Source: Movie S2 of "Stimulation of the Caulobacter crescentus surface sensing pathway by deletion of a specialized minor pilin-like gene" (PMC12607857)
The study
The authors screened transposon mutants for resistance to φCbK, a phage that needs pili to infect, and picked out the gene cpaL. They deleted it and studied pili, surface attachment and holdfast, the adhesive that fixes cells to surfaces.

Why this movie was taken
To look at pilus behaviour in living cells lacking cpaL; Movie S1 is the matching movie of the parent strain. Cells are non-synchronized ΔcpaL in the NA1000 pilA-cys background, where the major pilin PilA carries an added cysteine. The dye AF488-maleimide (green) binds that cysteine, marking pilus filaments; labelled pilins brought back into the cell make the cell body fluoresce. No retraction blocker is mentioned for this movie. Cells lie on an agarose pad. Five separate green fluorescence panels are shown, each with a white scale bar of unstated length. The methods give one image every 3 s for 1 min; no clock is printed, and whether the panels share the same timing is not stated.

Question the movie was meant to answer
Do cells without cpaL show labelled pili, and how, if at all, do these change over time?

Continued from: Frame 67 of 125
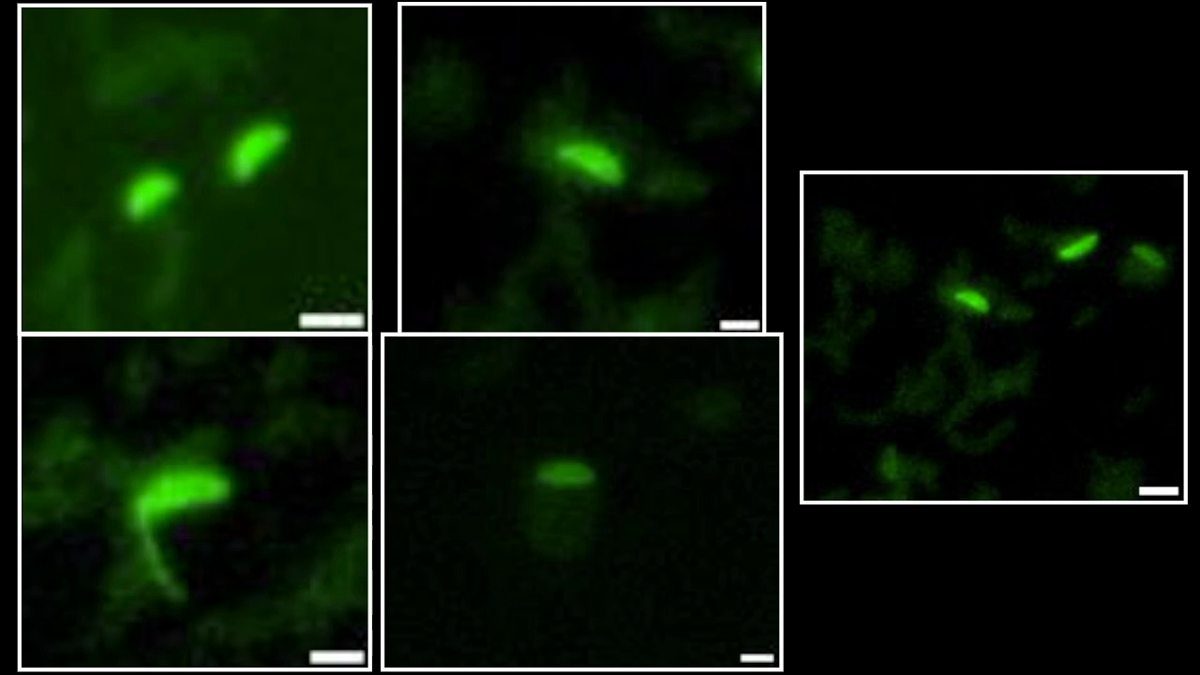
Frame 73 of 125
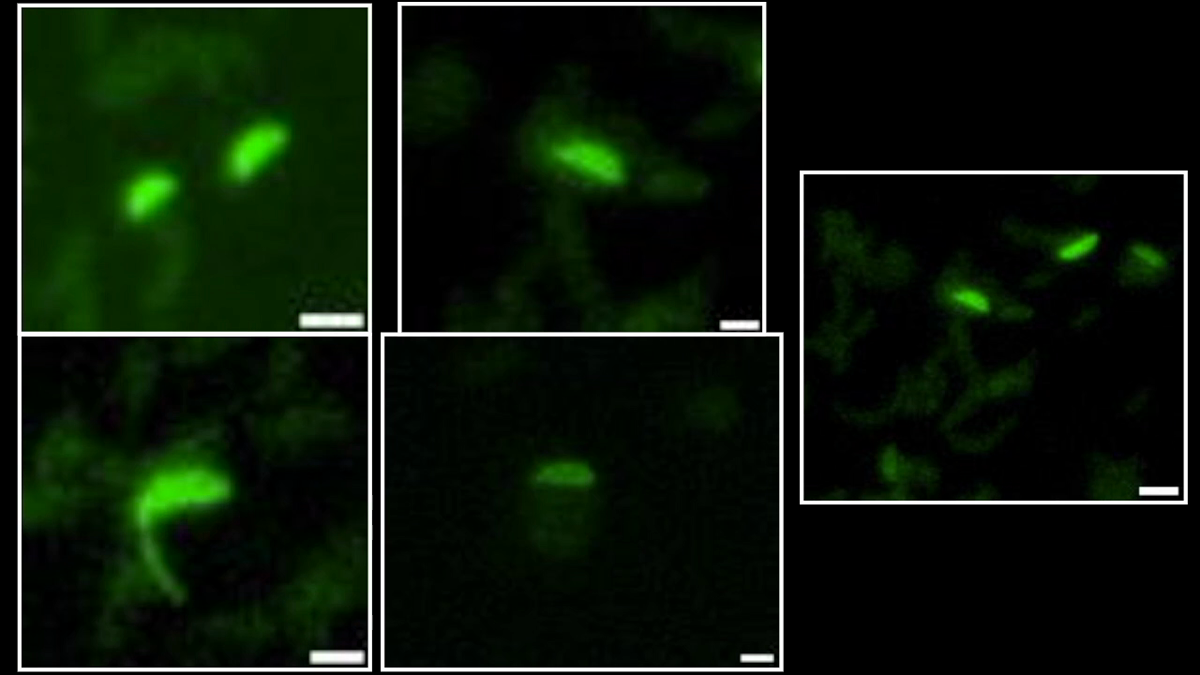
The second ΔcpaL cell is still holding its pilus extended, with no sign of retraction. The PilA-labelled tip has not moved measurably, and the shaft keeps the same gentle curve. A filament that neither tightens nor bows more shows no sign of sustained pulling on a stuck tip, nor of pilins being pushed in at the base against one. A paused motor with a free or weakly held filament would look like this.

The cell shown at two magnifications tapers further at the pole that drew back earlier, reaching out by about a tenth of the body length from its rounded state while the opposite pole stays put. This strengthens the case for a new short extension, and so for repeated cycling without CpaL. Still, no separate filament is resolved, and tilt or refocusing could mimic it.

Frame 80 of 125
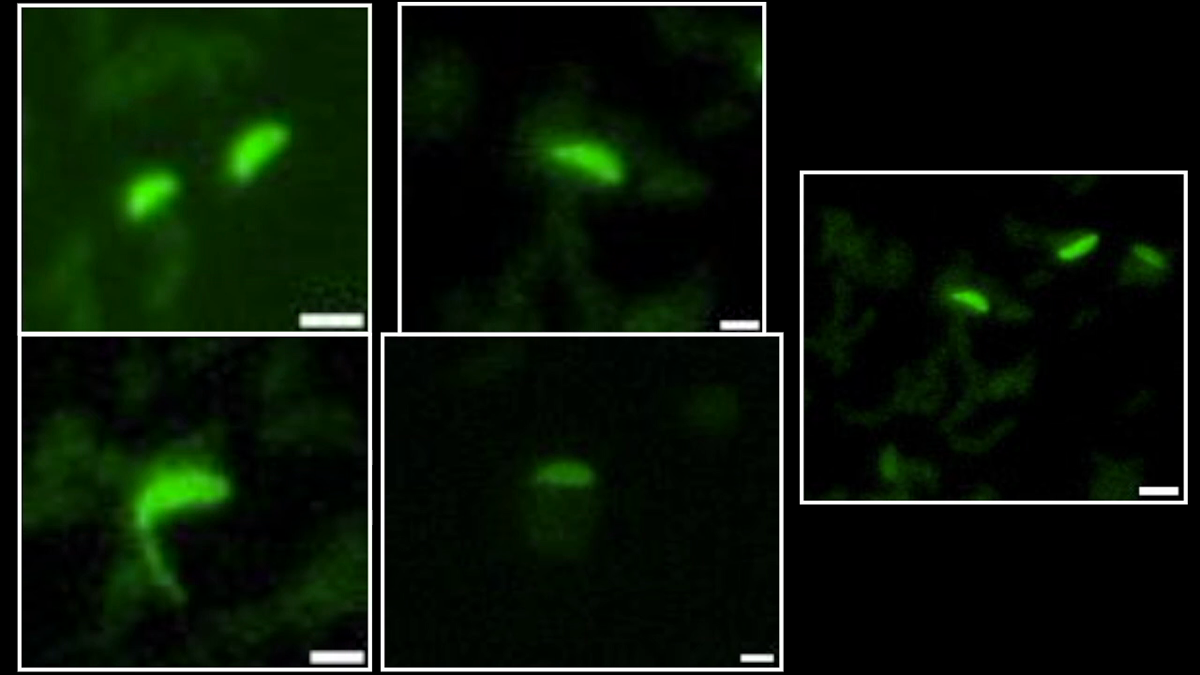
The second ΔcpaL cell is still neither extending nor retracting its pilus by a visible amount. The PilA-labelled tip and the pole keep their places and the shaft keeps its gentle curve. Nothing suggests that pilins are being removed against a stuck tip, which should straighten the shaft or drag the body toward it. CpaF is probably still making no net change in length.

The cell shown at two magnifications keeps its tapered pole but reaches little farther. Its body now looks slimmer and more clearly crescent-shaped, so part of the taper I read as a new extension may be the curved cell itself coming into focus or tilting. Repeated cycling therefore remains unproven. The other bright cells show no new filament.

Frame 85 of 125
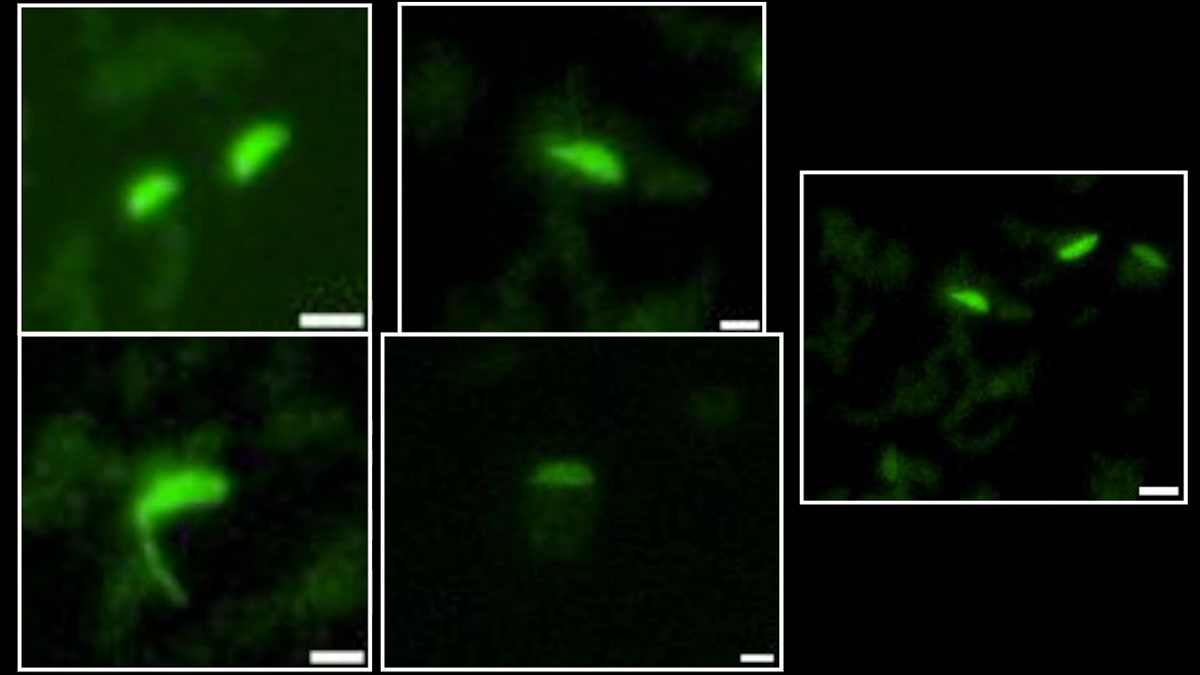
The second ΔcpaL cell is still holding its pilus extended: the PilA-labelled tip and the pole have not moved measurably, and the shaft stays smooth and gently curved, if anything slightly more bowed. The lack of tightening argues against CpaF steadily pulling on a stuck tip. A paused motor with a passively flexing filament is the simplest reading, though a pause this long could be ordinary variation between pili, and one cell cannot link it to the loss of CpaL.

The third cell may be putting out a short pilus again, since one pole now narrows to a faint point, but this is barely larger than the blur. It is the same pole that carried the earlier spike. The cell shown at two magnifications keeps its sharp taper without reaching farther, so no extension is proven there. The first cell remains visibly pilus-free.

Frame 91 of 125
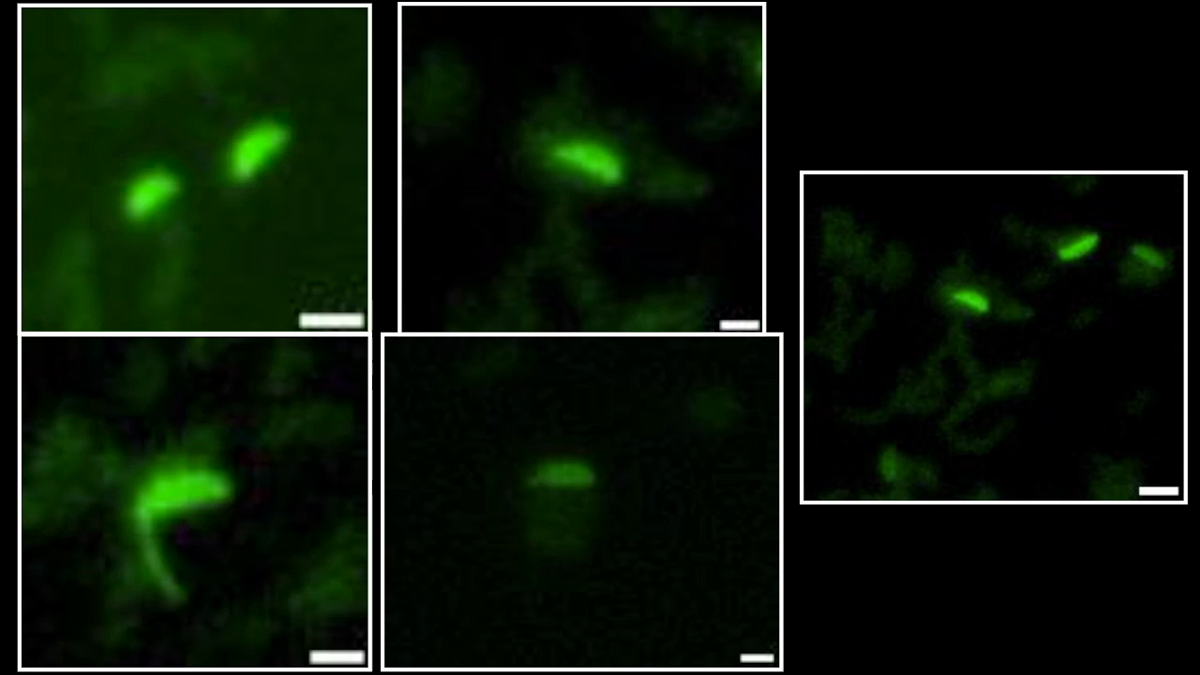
The second ΔcpaL cell is still holding its pilus extended: the PilA-labelled tip and the pole stay within the blur of their earlier places, and the shaft keeps its gentle curve. CpaF is probably still making no visible net change in filament length, and the body is not being pulled toward the tip.

The cell shown at two magnifications still reaches out at its tapered pole, in both views, though the point is slightly blunter. The taper has now lasted through several images, longer than a passing focus change would usually last, so a short pilus held against or just beyond the pole is possible. No filament has ever been resolved from the body, however, and a tilt of the curved cell would look the same.

The third cell's faint polar point persists and reaches slightly farther, a modest hint of extension that needs further growth to confirm. The first cell remains visibly pilus-free.

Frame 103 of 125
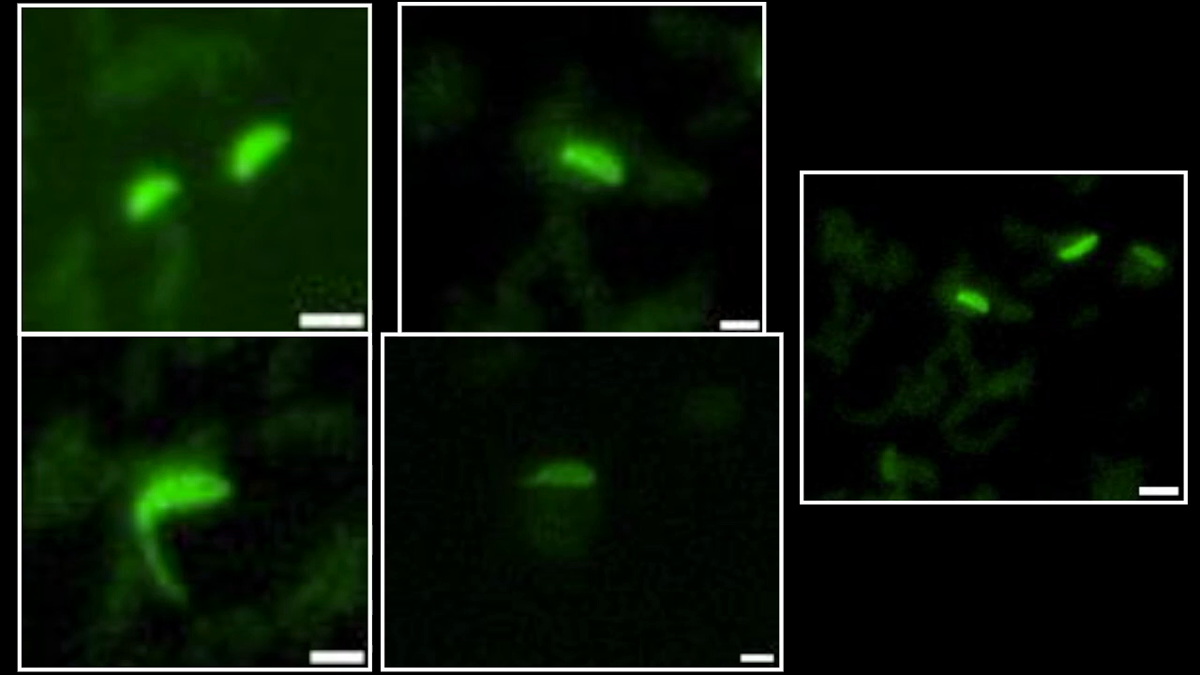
The third ΔcpaL cell is now more convincingly extending a short pilus. The faint PilA-labelled point at its pole has sharpened into a thin spike, reaching about a tenth of the body length farther while the opposite pole stays put. CpaF is probably adding pilins at the base. Sharper focus could exaggerate so small a gain, but it persists and continues the earlier hint. It is the same pole that carried the earlier spike, so this cell has probably extended twice without CpaL.

The cell shown at two magnifications has now lost its taper in both views, drawing that end back by about a tenth of the body length and leaving it rounded. Retraction of a second short, unresolved pilus fits, though tilting of the curved body still could explain it.

The second cell is still holding its pilus extended, with tip and pole in place. The filament is brighter at its base and fainter farther out, more likely from defocus than from lost pilins, since its length is unchanged. The first cell remains visibly pilus-free.

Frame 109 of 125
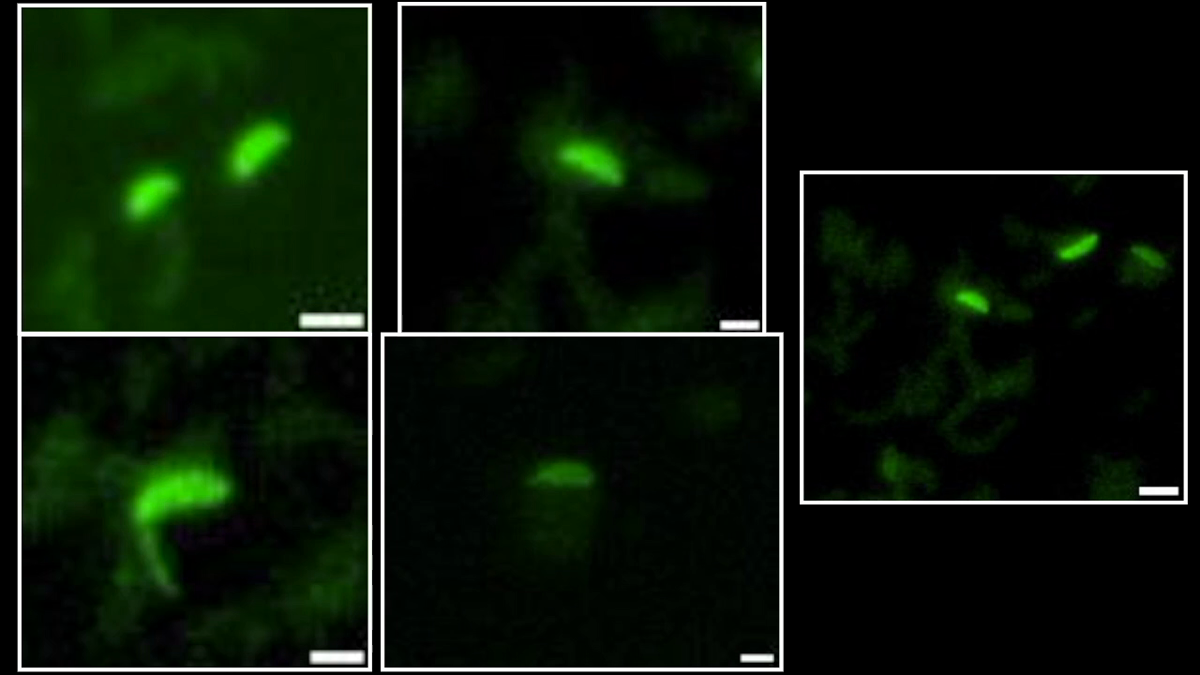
The third ΔcpaL cell has probably begun drawing its short pilus back in. The PilA-labelled spike has lost roughly a tenth of the body length, about what it had gained, and the pole is blunter while the opposite pole barely moves. CpaF switching from assembly to disassembly would do this, giving a brief extension and retraction without CpaL. The spike was faint, though, so a focus change could also erase it.

The second cell has probably just begun to retract its pilus. Its tip lies nearer the pole by about a tenth of the filament's length, more than it varied during the hold, and the shaft is straighter. CpaF starting to remove pilins at the base would do this, but one step of this size could still be a tip tilting out of focus.

The cell shown at two magnifications keeps its rounded pole, and the first cell remains visibly pilus-free.

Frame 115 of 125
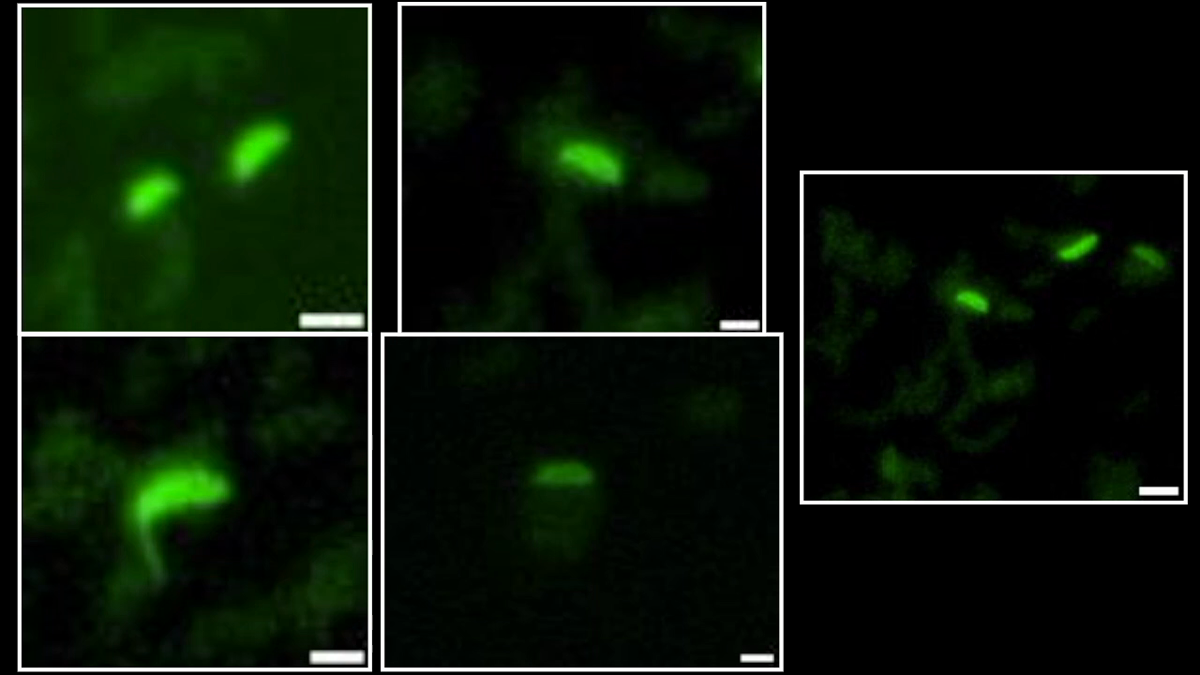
The second ΔcpaL cell has probably begun to retract its pilus after the long pause. The PilA-labelled tip has come nearer the pole by about a fifth of the filament's length, continuing the smaller step noted last time, while the far end of the body stays put. CpaF switching to pilin removal at the base would do this. The body, which had dimmed during extension, is slightly brighter again while most other bright cells keep fading, as expected if labelled pilins are returning, though focus could contribute. The filament has also swung sideways as it shortened, so its tip is no longer held in place by the agarose, if it ever was. The swing could carry the tip out of focus and exaggerate the loss, and most of the filament is still out.

The third cell has lost the rest of its short spike, leaving a blunt pole with the opposite pole unmoved. This supports complete retraction after a brief extension, though defocus of so faint a spike is not excluded.

The cell shown at two magnifications and the first cell remain visibly pilus-free.

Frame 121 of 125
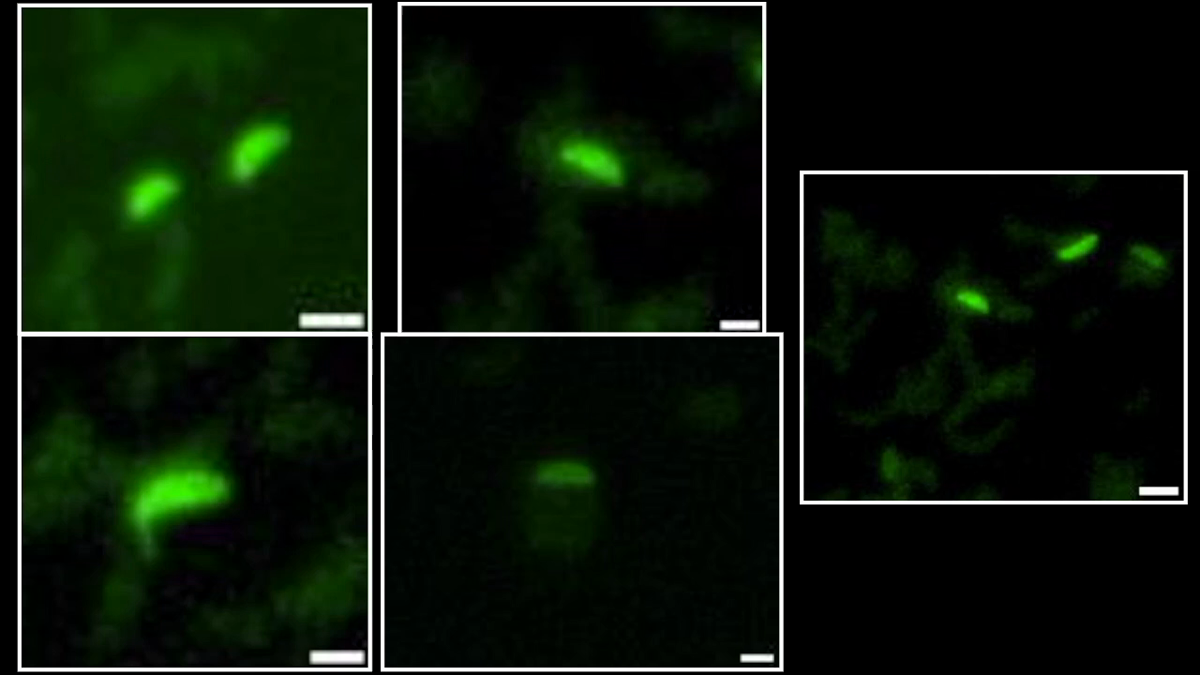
The second ΔcpaL cell is now clearly retracting its pilus. The PilA-labelled filament has lost between a third and a half of its remaining length, leaving a short, faint spike, while the pole and body stay in place. CpaF has probably switched to removing pilins at the base. The shortening continues the smaller steps noted before, so the swing suggested last time cannot account for most of the loss, though defocus may hide some of the faint tip. A slow start followed by a larger step resembles the first cell's retraction.

This cell has now extended, paused and begun retracting one resolved filament, the strongest evidence here that both directions work without CpaL. Phage resistance therefore probably reflects something other than frozen pili, such as fewer pili or a filament φCbK cannot use, which this movie cannot distinguish.

The other bright cells show no new filament.

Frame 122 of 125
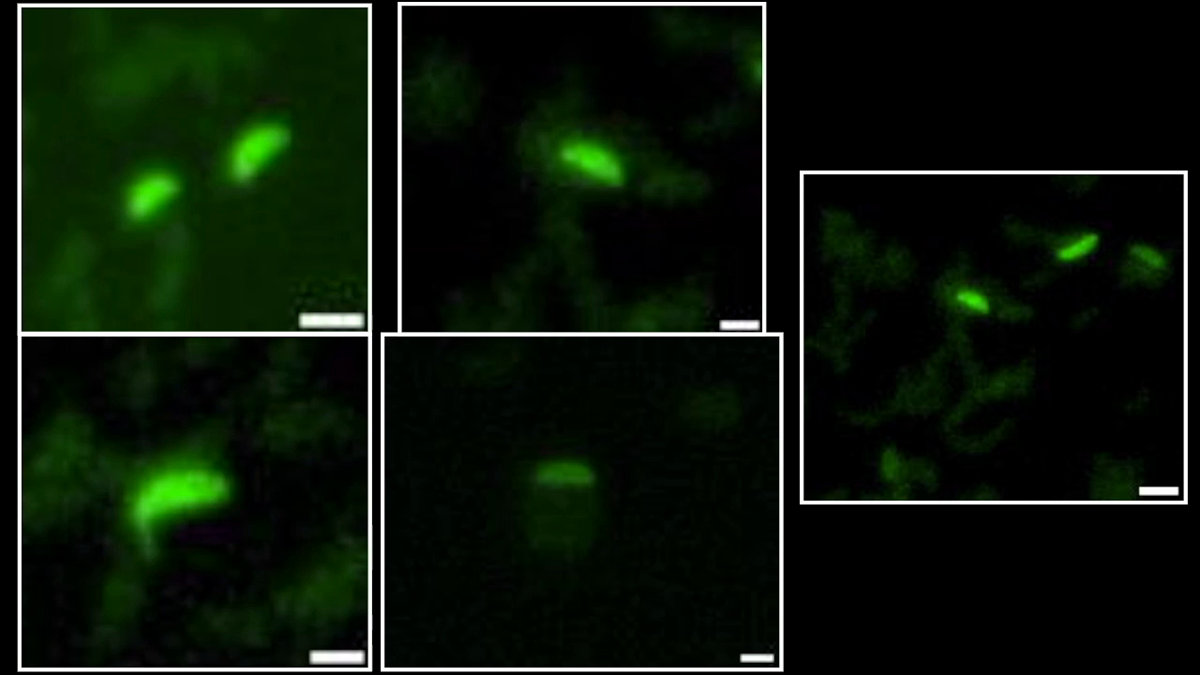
The second ΔcpaL cell has not visibly retracted its pilus any further: the short PilA-labelled spike keeps its length, its faint tip and its place at the pole, and the body is still. This does not show that CpaF has paused again. The methods' one image every 3 s for 1 min would give only about 20 images, so the movie's 125 frames probably repeat each image about six times, and these neighbouring frames may show the same moment. The retraction noted last time therefore stands, but its completion has not been seen.

The other bright cells also show no new filament or change at their poles, so nothing here alters the case that pili can extend and retract without CpaL.

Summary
Tad pili work as a reversible polymer: CpaF probably adds PilA subunits at the base to extend the filament and removes them to retract it. ΔcpaL cells did both. The 125 frames hold 21 separate images, each repeated about six times and renewed together in all panels. At the stated 3 s this spans 60 s, or 0.5 s per frame, though whether every field was filmed at that interval is unconfirmed.

The first cell began with a pilus about a third longer than its body and retracted it almost completely by frame 37 (~18 s), accelerating steadily. Its body brightened by nearly a tenth meanwhile, while its neighbour did not, which supports return of labelled pilins. The second cell began extending by frame 13 (~6 s), grew without clear slowing until frame 43 (~21 s), and held its pilus until about frame 103 (~51 s). It then retracted to a short spike by frame 121 (60 s). Its body dimmed during extension, partly by bleaching, and brightened again during retraction. The third cell probably extended and lost a short spike twice at one pole, peaking at frames 31 and 103. A cell shown at two magnifications tapered and blunted twice, possibly from short pili, though tilt remains possible.

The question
Yes: ΔcpaL cells show labelled pili, and these change length in both directions. Frames 1–37 show near-complete retraction in the first cell; frames 13–43 show extension in the second, and frames 109–121 its retraction. The third cell's cycles are less secure.

It answers only partly how normal these pili are. In the parent movie, S1, pili also extend, hold still for tens of seconds and retract, so this behaviour is not peculiar to the mutant. Some parent cells carry two pili at one pole, which no ΔcpaL cell here clearly does, but few cells are shown and they were probably chosen. Phage resistance is not explained by a complete loss of pili or motion. Retraction is in any case reported not to be essential for φCbK infection (PMC11300603).

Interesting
1. The second cell held its pilus out for half the movie, then retracted it. CpaF might dwell before reversing, or the agarose might hold the tip. I am fairly sure of the pause, not its cause, and a parent cell also holds a pilus about 30 s before retracting it. Dwell times in many mutant and parent cells, on pads of different stiffness, would test this.

2. The held shaft kept a gentle curve with only slight flexing, and the body was not visibly drawn toward the tip. Tip attachment may be weak or absent. CpaL has been proposed to sit at the pilus tip, with a pilin-like domain and a von Willebrand factor A domain (PMC13170226), so its loss might weaken gripping or phage binding; this is a guess. Force measurements, CpaL localization and phage-binding assays would test it.

3. Pilus use was uneven: the first cell did not visibly extend again after frame 37, while the third cell's pilus stayed very short. Cells may differ in cycle stage, pilin supply or motor commitment. Confidence is low because short pili are barely resolved. Longer movies of synchronized cells, with focus stacks and complementation, would test it.

